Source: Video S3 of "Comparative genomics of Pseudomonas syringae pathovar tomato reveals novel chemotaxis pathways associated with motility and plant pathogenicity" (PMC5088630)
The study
The authors disrupt or delete genes of two chemotaxis gene clusters, che1 and che2, in the tomato pathogen strains PtoDC3000 and Pto1108, and test how the bacteria move in liquid, in soft agar and on surfaces, and how they grow in plants.

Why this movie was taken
It is one of three matching movies of live bacteria in rich liquid medium (King's B, KB): wild-type Pto1108, a cheA1 disruption mutant and, here, a cheA2 disruption mutant. cheA1 and cheA2 each encode the histidine kinase of their cluster, part of a two-component signalling relay. The mutant carries an insertion that splits cheA2 into two fragments, with an early stop codon. The cells are unlabelled, with no fluorescent marker; the text describes dark-field microscopy at 400x, although the background in the frames is bright. Single field, no labels, clock or scale bar; frame interval not stated. The file has 4000 frames but only about 500 distinct ones, so many are repeats.

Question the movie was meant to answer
How do individual cells of the cheA2 mutant behave in liquid: do they move, and if so, what are their paths like?

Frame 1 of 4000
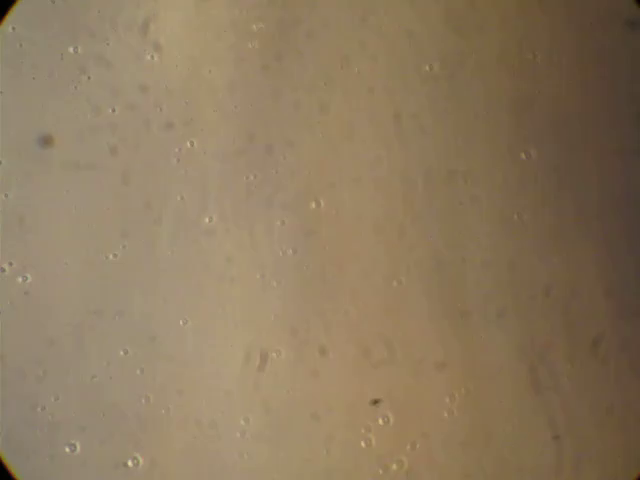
The system is a population of *Pseudomonas syringae* cells suspended in rich medium, each normally propelled by flagella at its pole. Each flagellum is turned by a rotary motor powered by ion flow across the inner membrane. In well-studied bacteria, chemoreceptors control the kinase CheA, which passes phosphate to CheY; phosphorylated CheY binds the motor and changes its rotation, making a polarly flagellated cell reverse or turn. CheA therefore steers and does not supply power. Here cheA2 is split, so its kinase is probably non-functional, while cheA1 remains intact. If CheA2 is the main input to the motor, the mutants should still swim but change direction abnormally, probably with long smooth runs. If they only jiggle, motility itself has failed; if they turn normally, another pathway may be supplying the signal.

At this moment the cells are sparse and spread singly or in small loose groups, with no large aggregate, so most have room to move freely. Refraction alone reveals them as tiny specks, many ringed because they probably lie at different depths; some specks and the blurred smudges may be debris or dirt on the optics. Flagella are not resolved, and one frame cannot distinguish swimming from Brownian motion or drift.

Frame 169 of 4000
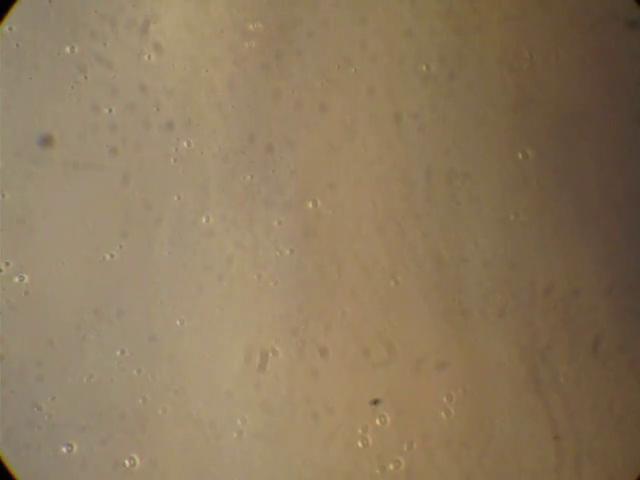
The mutant population has two parts, and one of them is moving. Small slender cells travel between the ringed specks, so splitting cheA2 has not abolished motility. One rod-shaped cell in the loose group farthest from the dim side glides along a smooth curve for about four of its own lengths, staying elongated along its path. Others nearby travel in the opposite direction or sideways. Such persistent, differently directed paths do not fit flow, which would carry neighbours together, or Brownian motion, which would not hold a heading for so long. Flagellar swimming is the simplest reading, though flagella are not resolved. Steps are short, roughly a fifth of a body length per new image, and the time between images is unknown.

The ringed specks are not swimming. They keep their spacing and shift together by a tiny amount, as expected of cells or particles stuck to the glass and carried by slight slide movement. The dark smudges do not shift with them, so those are probably dirt in the optics. This corrects my earlier reading of the ringed specks as mostly suspended cells with room to move.

The followed cells bend gradually and none clearly reverses, but these paths are too short to decide how CheA2 loss affects turning.

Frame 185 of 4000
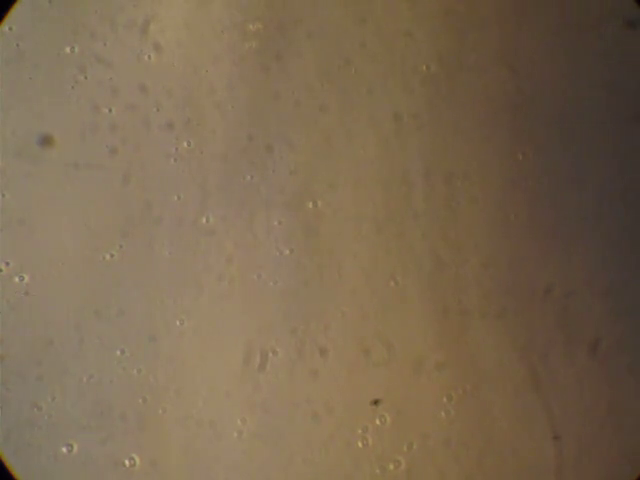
I can follow no mutant cell's path through this interval, which holds only a few distinct images and a strong fall in light; this is a failure of the view, not evidence that the swimmers stopped. The ringed specks keep their places and spacing, including the pairs and loose groups, which supports the reading that they are cells or particles held at the glass. An attached cell could still have a working motor, so their stillness does not show that losing CheA2 stops flagellar rotation.

A few of the faintest specks are lost, some of them in well-lit medium. They could be free cells leaving the focal plane, but none can be followed along a path. Specks on the darkening side fade in place as the illumination drops, so that loss is not cell departure.

The longest curved trace also stays fixed, so it is probably a fibre or scratch and not a swimmer's track. The interval is too brief to judge runs or reversals.

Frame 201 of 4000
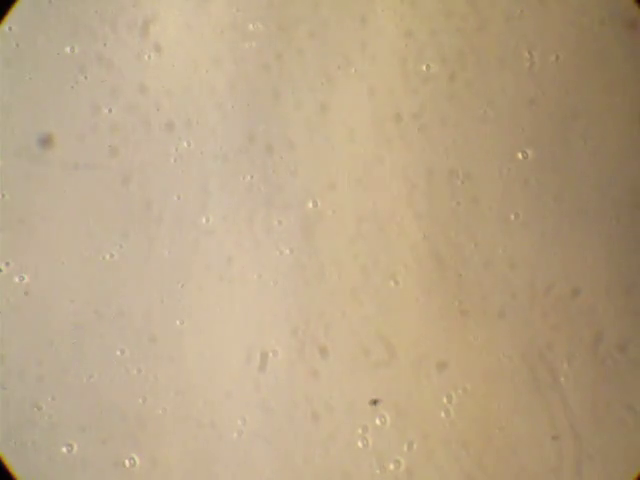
The held part of the mutant population has clearly not left, while the changing light hides whether the small swimmers are still moving. As the light dips and then returns, the ringed specks that had faded on the dark side reappear at the same sites with the same spacing, including the group near the dark particle. This supports the reading of cells or particles held at the glass; swimmers would be unlikely to keep that arrangement.

A few tiny specks appear in the medium, including some on the side that stayed lit, such as one just above an isolated ringed speck. They could be free cells coming into focus, though better contrast could also reveal cells already there. No path, turn or reversal can be read across these few images.

I called the long curved trace fixed, but it now looks paler, doubled and displaced while nearby ringed specks stay put, so it is probably an out-of-focus fibre or scratch whose shadow shifts with the light, not a cell's path.

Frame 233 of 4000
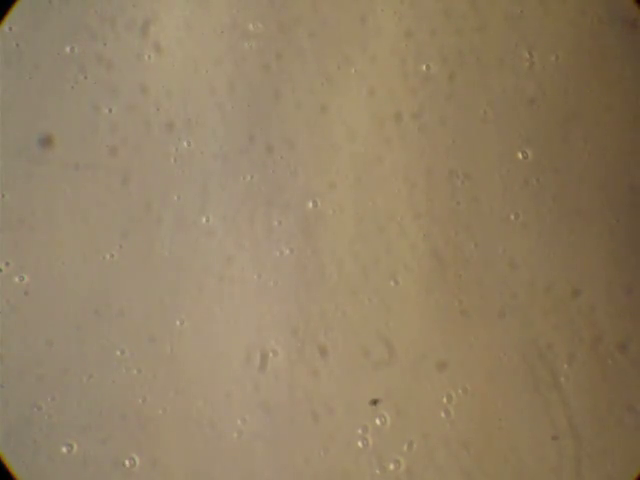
A mutant cell swims through the field while the attached population stays in place, and it is much faster than the small cells I followed at the start. It enters beside an isolated ringed body on the better-lit side, curves round it and heads straight on, covering more than a body length with each new image and stretched along its direction of travel. It moves alone while its neighbours stay still, so neither slide movement nor flow explains it. A cell with split cheA2 can therefore still drive itself quickly, most simply with a working flagellar motor. It does not reverse in the few images of this interval.

Between the two isolated ringed specks on the dimmer side, a small faint body becomes clearer and holds its position to the end. A weak trace already lay there before the light dipped, so it is probably a fixed cell or speck revealed by better contrast rather than a cell that has just arrived.

The tiny speck noted earlier just above the upper ringed one is less distinct as the light falls, so its fading is weak evidence for departure.

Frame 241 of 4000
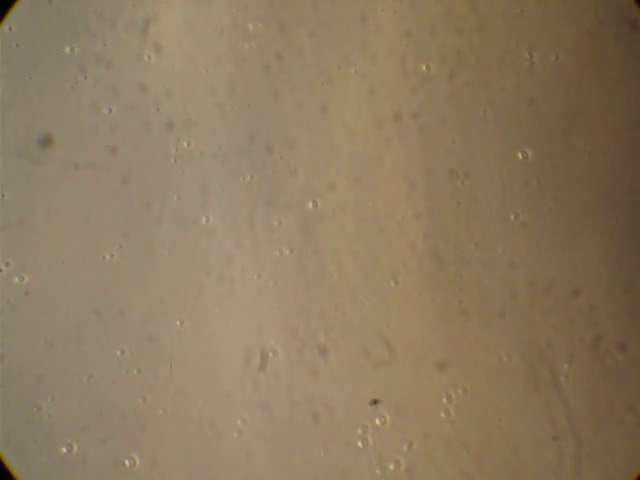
The fast mutant cell swims on in the same direction. Below the ringed body it passed, it now appears as a thin streak along its path, still advancing nearly two body lengths per new image with no sign of a reversal. This extends one smooth run, though one cell over two or three images cannot show whether losing CheA2 lengthens runs in general.

The ringed cells or particles keep their places and spacing, and the faint body between the two isolated ringed specks is still there. Its persistence fits something held near the glass. A free cell this small should jiggle and wander by Brownian motion even with a dead motor, so lasting stillness points to attachment rather than simple loss of motility.

A few of the faintest specks lose contrast as the dimmer side darkens further, so their fading need not mean that cells swam away.

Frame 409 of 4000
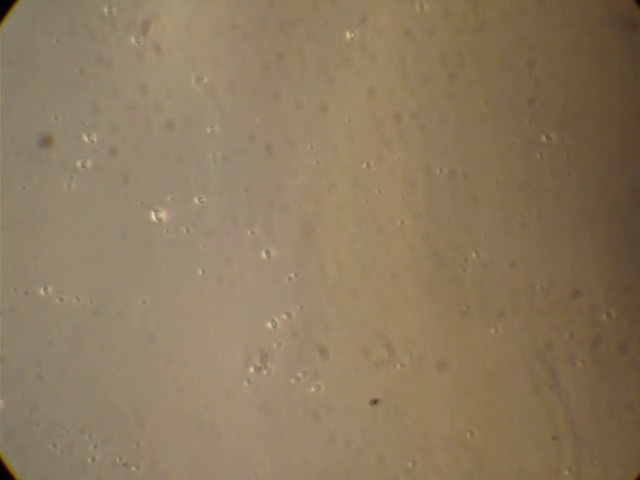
Before the field starts to move, mutant cells are still swimming on their own. The fast cell continues past the ringed body for several more images without reversing, then can no longer be followed, while a small slender cell elsewhere creeps a body length or two as its fixed neighbours stay put. Two cells of one culture thus move at very different speeds. The slow one may be hindered by the glass, or its motor may be weaker; the movie does not say which.

Then the cells and particles all travel together, and this is not swimming: the slide is being moved, or the fluid is sweeping everything along. Swimmers would scatter with individual speeds and turns, whereas these all shift the same way. The earlier ringed specks slide out while a new population enters from the opposite side, nearly pauses, then moves on with its brightest speck and smaller neighbours keeping their spacing. The even displacement and stop-start rhythm favour slide movement over flow.

The dark compact particle and long curved trace stay put, so I was wrong to treat that particle as a landmark among the cells; both probably lie in the optics. Some cells sit in short strings, possibly loosely adhering siblings.

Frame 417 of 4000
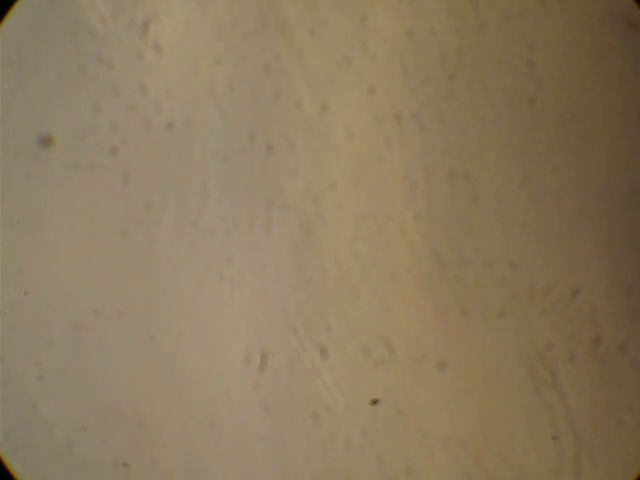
The mutant cells have not swum away. The whole population drops out of view at once, within a few frames and perhaps in a single new image, from the brightest ringed body to the smallest specks and short strings. Independent swimmers would leave at different times and in different directions, so the slide has probably been moved too fast for the camera to resolve them, or the focus has been changed. Faint parallel slanting streaks in otherwise empty medium fit cells smeared by fast slide movement, though scratches are possible. They are not swimming paths.

What remains serves as a blank: the smudges, dark particle and long curved trace persist without the cells, supporting their place in the optics. So do a few tiny dark dots, including one among the small group near the lower edge, so some of the faintest specks I took for possible free swimmers may be dirt. This interval says nothing about how losing CheA2 affects motility.

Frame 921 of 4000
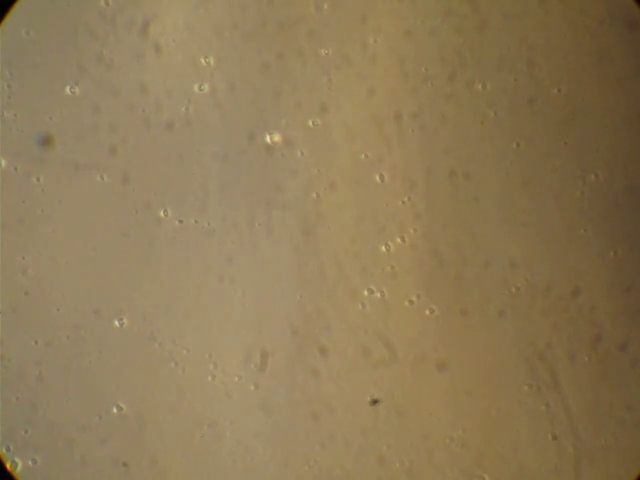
The mutant population returns and, once the slide stops, swimmers can again be followed among the held bodies. Sharp bodies reappear almost at once, but in a different part of the slide; the slide then moves twice more before coming to rest. This supports fast slide movement, not a refocus or cells swimming away, as the cause of the blank.

During the long rest that follows, more than a dozen small cells travel on persistent, curving paths, most at about a fifth of a body length per new image. One starts beside a dark smudge, swings round it and climbs away for several body lengths; others head in quite different directions. The ringed specks do not move with them, so this is independent movement, and it holds direction too long for Brownian wandering. Flagellar motors that still work without intact CheA2 are the simplest explanation.

The ringed specks keep their places and spacing, and so do many tiny ones, including the row trailing from one ringed body. Free cells with dead motors should drift apart, so these are probably cells or debris stuck to the glass. The followed paths mostly bend gradually rather than reverse, but each covers only a small part of a cell's track.

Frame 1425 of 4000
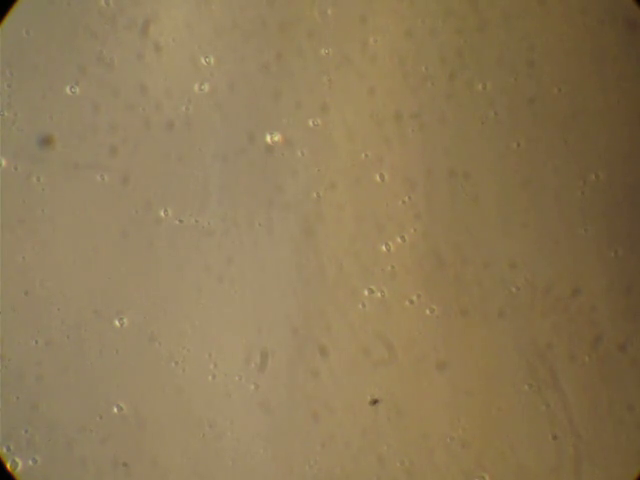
Mutant cells are swimming here, and several can be followed as individual bodies. In the middle of the field one cell moves out along a smooth arc, bends round through more than a right angle and heads back toward the side it came from, turning as it goes rather than backing up. Another threads past the ringed body in the lower part of the well-lit side, running beside it and on for more than five body lengths. Others move at the same time in unrelated directions while the ringed bodies and most nearby tiny ones stay put. Working motors despite the split kinase are therefore the best reading, with flow, slide movement and Brownian motion poor alternatives.

The bends fit swimming close to glass. In *P. aeruginosa*, the rotating body and flagellum interact with the surface and make paths more circular and slower (PMC5155295). That could account for the curved tracks here without any change in motor switching, so a smooth arc is not in itself evidence that CheA2 loss has stopped reversals.

Short, faint, curved traces also appear in open medium for a single image each. Some may be parts of such paths smeared by the video, but those lone traces remain ambiguous.

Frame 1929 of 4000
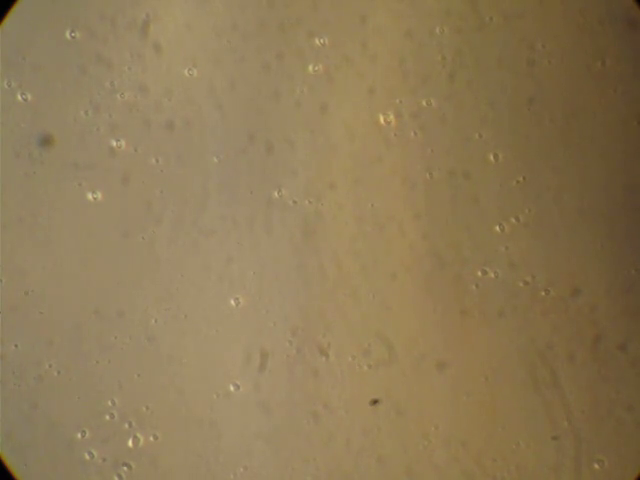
The slide carries the whole field early on, and once it rests the mutant cells resume visible swimming of their own. In two pulses every body smears into a short streak along the same direction, then settles with its spacing kept, including the row of tiny bodies trailing one ringed cell. A new loose group enters beside the lower edge and also holds still. The tiniest row members travel with the ringed bodies, so they belong to the sample and are probably attached cells or debris.

Against that still background at least fifteen small cells follow persistent curved paths, with headings that differ between neighbours. One moves diagonally toward the well-lit side for about five body lengths, and another nearby later comes back the opposite way over a similar stretch. These are unlike the slide streaks, which are parallel and shared.

The cells keep direction for many images at a modest rate, about a fifth of a body length per image. This supports intact propulsion without intact CheA2. Their turns are mostly gradual bends; clear back-and-forth reversals are not evident, but a method that follows smooth paths best could miss them, so steering is only partly read.

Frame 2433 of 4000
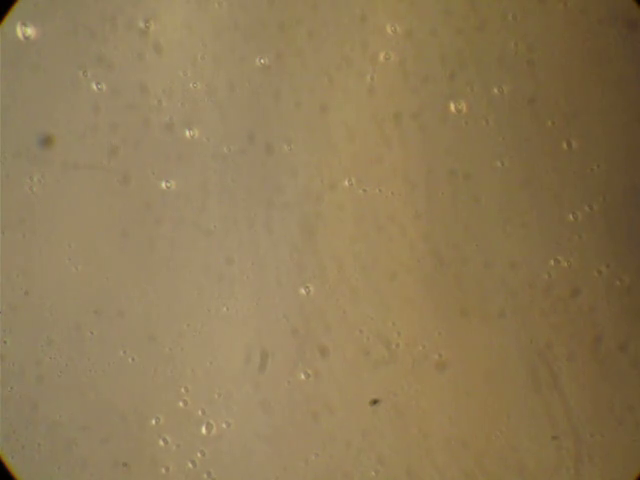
Mutant cells swim in loops above a layer held at the glass. After the slide has come to rest, a cluster of small cells in the lower middle of the field traces bending paths that pass close to one another, each several body lengths long, one heading down, one up and one curving back on itself. They move independently while the ringed bodies beside them stay fixed, so the movement is their own. Tight curves of this kind are expected of flagellated rods close to a surface, and they show that the motors work, but not how often they switch.

Earlier in the interval the slide is moved in two short steps, and ringed bodies and tiny specks alike shift together. They then rest in the same arrangement to the end, including the loose group by the lower edge and the row trailing one ringed cell. A bright body and a small cluster of faint ones enter at the edge and also hold still. These are probably adhering cells or debris, which tells us nothing about their motors.

A faint trace beside the dark particle stays put while the cells shift, then sharpens in place, so it lies in the optics. Fixed marks can thus strengthen and fade, but that cannot produce bodies that advance step by step.

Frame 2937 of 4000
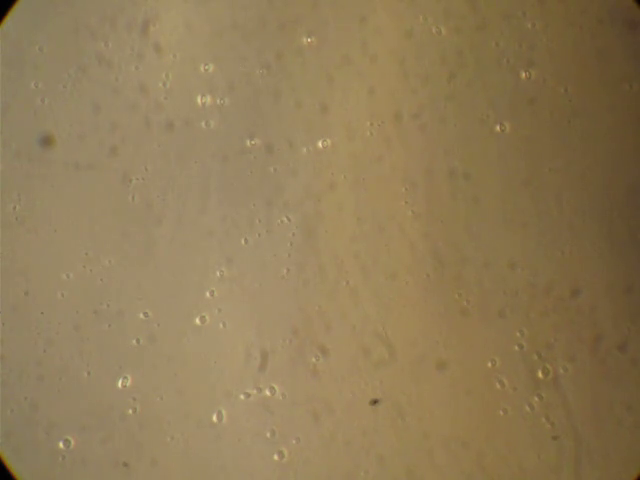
Once the slide has stopped, a mutant cell swims a clear loop. In open medium beside the curved row of tiny bodies, a dark rod moves up, bends over the top of an arc, comes down the far side and turns back beneath, completing well over half a circle about three body lengths across. Its long axis swings round with its path, as expected of a self-propelled rod and not of drifting debris. About a dozen cells follow persistent paths in other directions. Motors therefore still drive cells without intact CheA2. The loop could come from swimming next to glass, so it does not by itself reveal altered switching.

Before this the slide carries everything once. The loose group from the lower edge reappears far across the field with its members in the same arrangement. Faint clusters and even a lone pair of tiny specks make the same jump, so they are fixed to the same surface as the ringed bodies.

The newly entered bodies range from large rings to tiny dots, some spaced along a curved row. Cells from one culture should be rods of roughly similar size, and sibling chains would normally touch, so many are probably droplets or residue on the glass, which weakens my idea of adhering siblings. The moving rods are small and slender, and they are the likeliest true bacteria here.

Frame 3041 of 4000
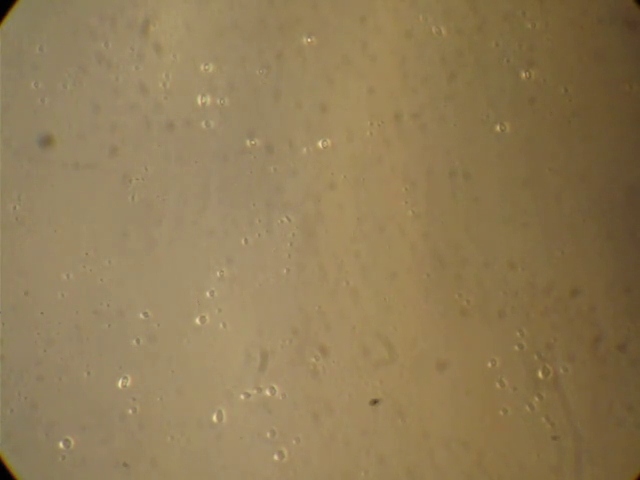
With the slide still, mutant cells swim past the fixed bodies. One runs down alongside the curved row of tiny bodies for three to four body lengths, keeping close to the row while its members do not move. Near the row's lower end another slender cell curves in toward the last ringed body, and farther toward the dim side a third crosses open medium. The fixed row makes a good ruler: its members stay within a small fraction of a cell's width, so the passing cells are not carried by the slide. This is further evidence that propulsion survives the split in cheA2. The runs are smooth, but too short to say that reversals have been lost.

Orientation adds a test for the held bodies. In other bacteria, a cell stuck to glass by its flagellum spins about that point as the motor turns, and altered CheA signalling shows up as changed switching of the spin. Here the upright oval body and its elongated neighbour keep the same long axis at every sample, so nothing suggests tethered rotation. They could be cells glued down along their sides, or not bacteria at all.

A few very faint dots also come and go in open medium without a visible path, and video refresh could explain those.

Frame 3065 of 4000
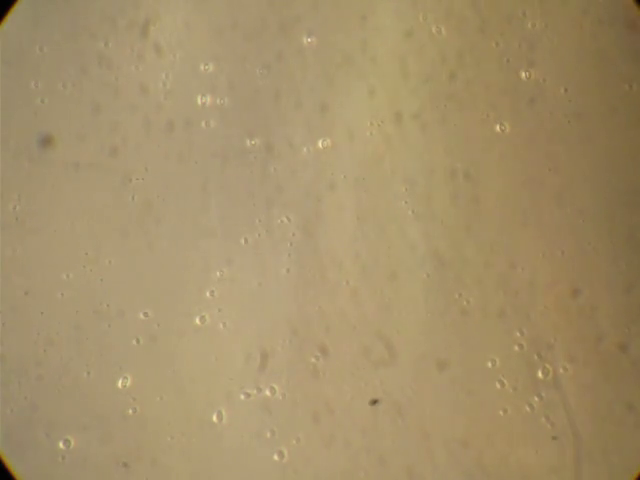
I can follow no mutant cell over these few images, because the light changes too strongly; much of the apparent turnover among the faintest bodies comes from that change. As the light dips, the tiny specks on the dim side vanish, and when it recovers several reappear at the sites they held before, including one just beyond the small speck beside the upper ringed body there and another in open medium well below the lower ringed body. Swimmers would be very unlikely to return to the same spots, and free cells with dead motors should wander, although this brief interval may hold only a few distinct images. These specks are probably attached cells or debris.

Dots that merely come and go on the dim side are therefore poor evidence of swimming. That does not touch the cells followed earlier, which advanced step by step in steady light. The ringed bodies hold their places and orientation. No run or reversal can be read in this interval.

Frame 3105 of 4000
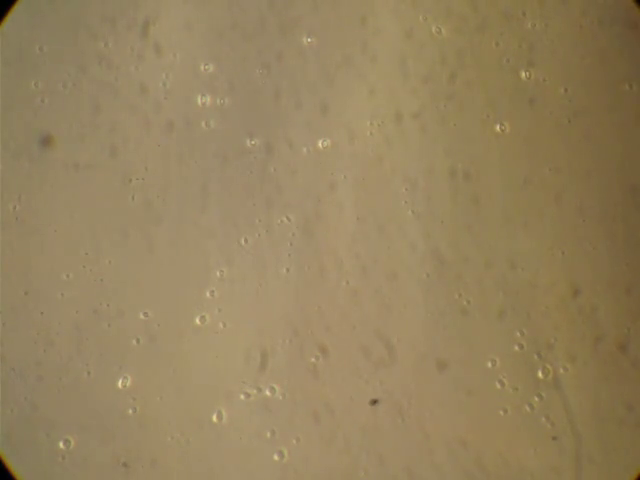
A slender mutant cell is moving slowly toward a fixed speck while the held population stays at rest. Below the lower ringed body on the dim side, a faint mark lies a body length from a tiny fixed speck and then draws nearer image by image. It can be picked up again in successive images, so it is unlikely to be mere video refresh. Its pace is slow, about a tenth of a body length per new image. It could be a weakly driven cell sliding along the glass or one only partly free of it; over so few images Brownian creep is also possible.

The ringed bodies, the row of tiny specks and the faint clusters keep their places, and the upright oval body keeps its long axis, so nothing suggests tethered rotation. Another faint dot emerges just to the left of the lower ringed body and is still there at the end, which argues against a swimmer.

No clear reversal is visible, so whether intact cheA1 can steer these cells without cheA2 remains unread.

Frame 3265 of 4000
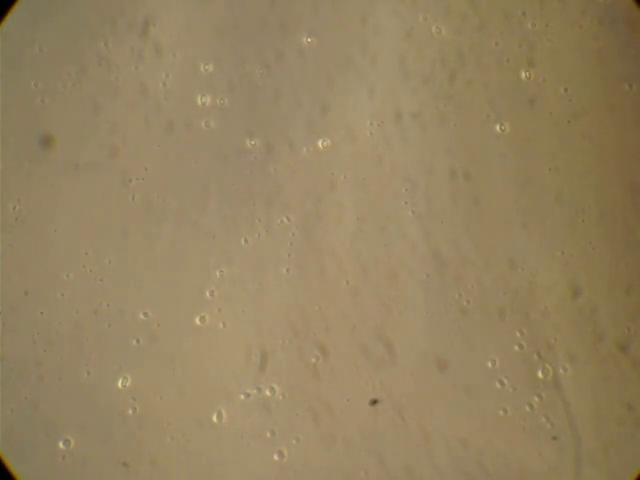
A mutant cell slips slowly past a fixed speck and out the other side. The speck well below the lower ringed body on the dim side keeps its site, while the slender cell that had approached it lies against it, bends over its upper edge, merges with it for a few images, emerges on the far side and then turns downward, elongated along its path. That orderly passage argues against both video refresh and a cell rocking about an attachment point. It is slow, one to two body lengths over the interval, perhaps because the cell is sliding against the glass.

Other cells travel farther at the same time. One runs down through the loose group near the long curved trace for nearly four body lengths, drawn out along its direction; another crosses open medium in the middle of the field. Their headings differ, so flow does not explain them, and they again fit motors that work without intact CheA2.

The ringed bodies, the row of tiny specks and the faint clusters keep their places, so the case for attached cells or debris holds. I see gradual bends but no clear reversal, and no spin that would report motor switching.

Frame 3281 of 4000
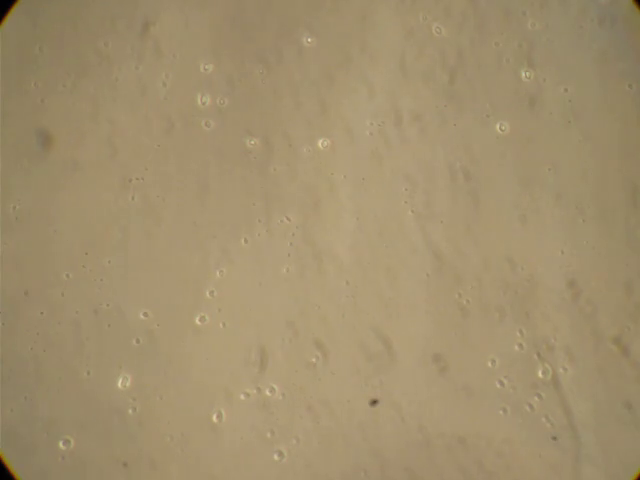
The slow mutant cell has left the speck it was passing. The speck stays put, and the slender cell, last seen turning downward, now shows as a faint, elongated mark below it, separated by a clear gap. That position continues its earlier path, so this is probably the same cell and not a new one, although the light changes so sharply that the link is not certain. It supports a free, slowly moving cell over one rocking about an attachment.

For the rest of the population, light and not motility explains most of the change. On the dim side, tiny specks below the lower ringed body blur or vanish, then return at their old sites as the light evens out. Swimmers would hardly do that, so these are probably attached cells or debris. The ringed bodies keep their places and orientation.

A few dots newly visible in open medium have no path and could be revealed by the better contrast. These few images show no reversal, so steering is not read here.

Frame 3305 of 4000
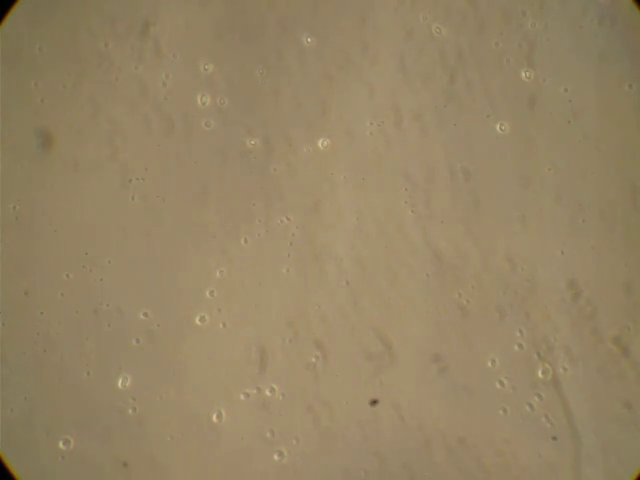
The mutant population does not visibly change: the ringed bodies, the row of tiny specks and the faint clusters all hold their sites, and no cell makes a path I can follow. The small angular group of tiny specks below the upright oval body's cluster is a useful check, because its members keep the same spacing in every sample while the light falls across that side. Free cells, whether swimming or only jiggling, would probably loosen that pattern, although only a few distinct images may be new.

A few of the faintest dots nearby lose contrast as the field dims, so their fading is not evidence of cells leaving. The stillness again fits attached cells or debris and says nothing about whether their motors turn. With no run, reversal or spin to read, this interval cannot show whether CheA2 loss alters steering.

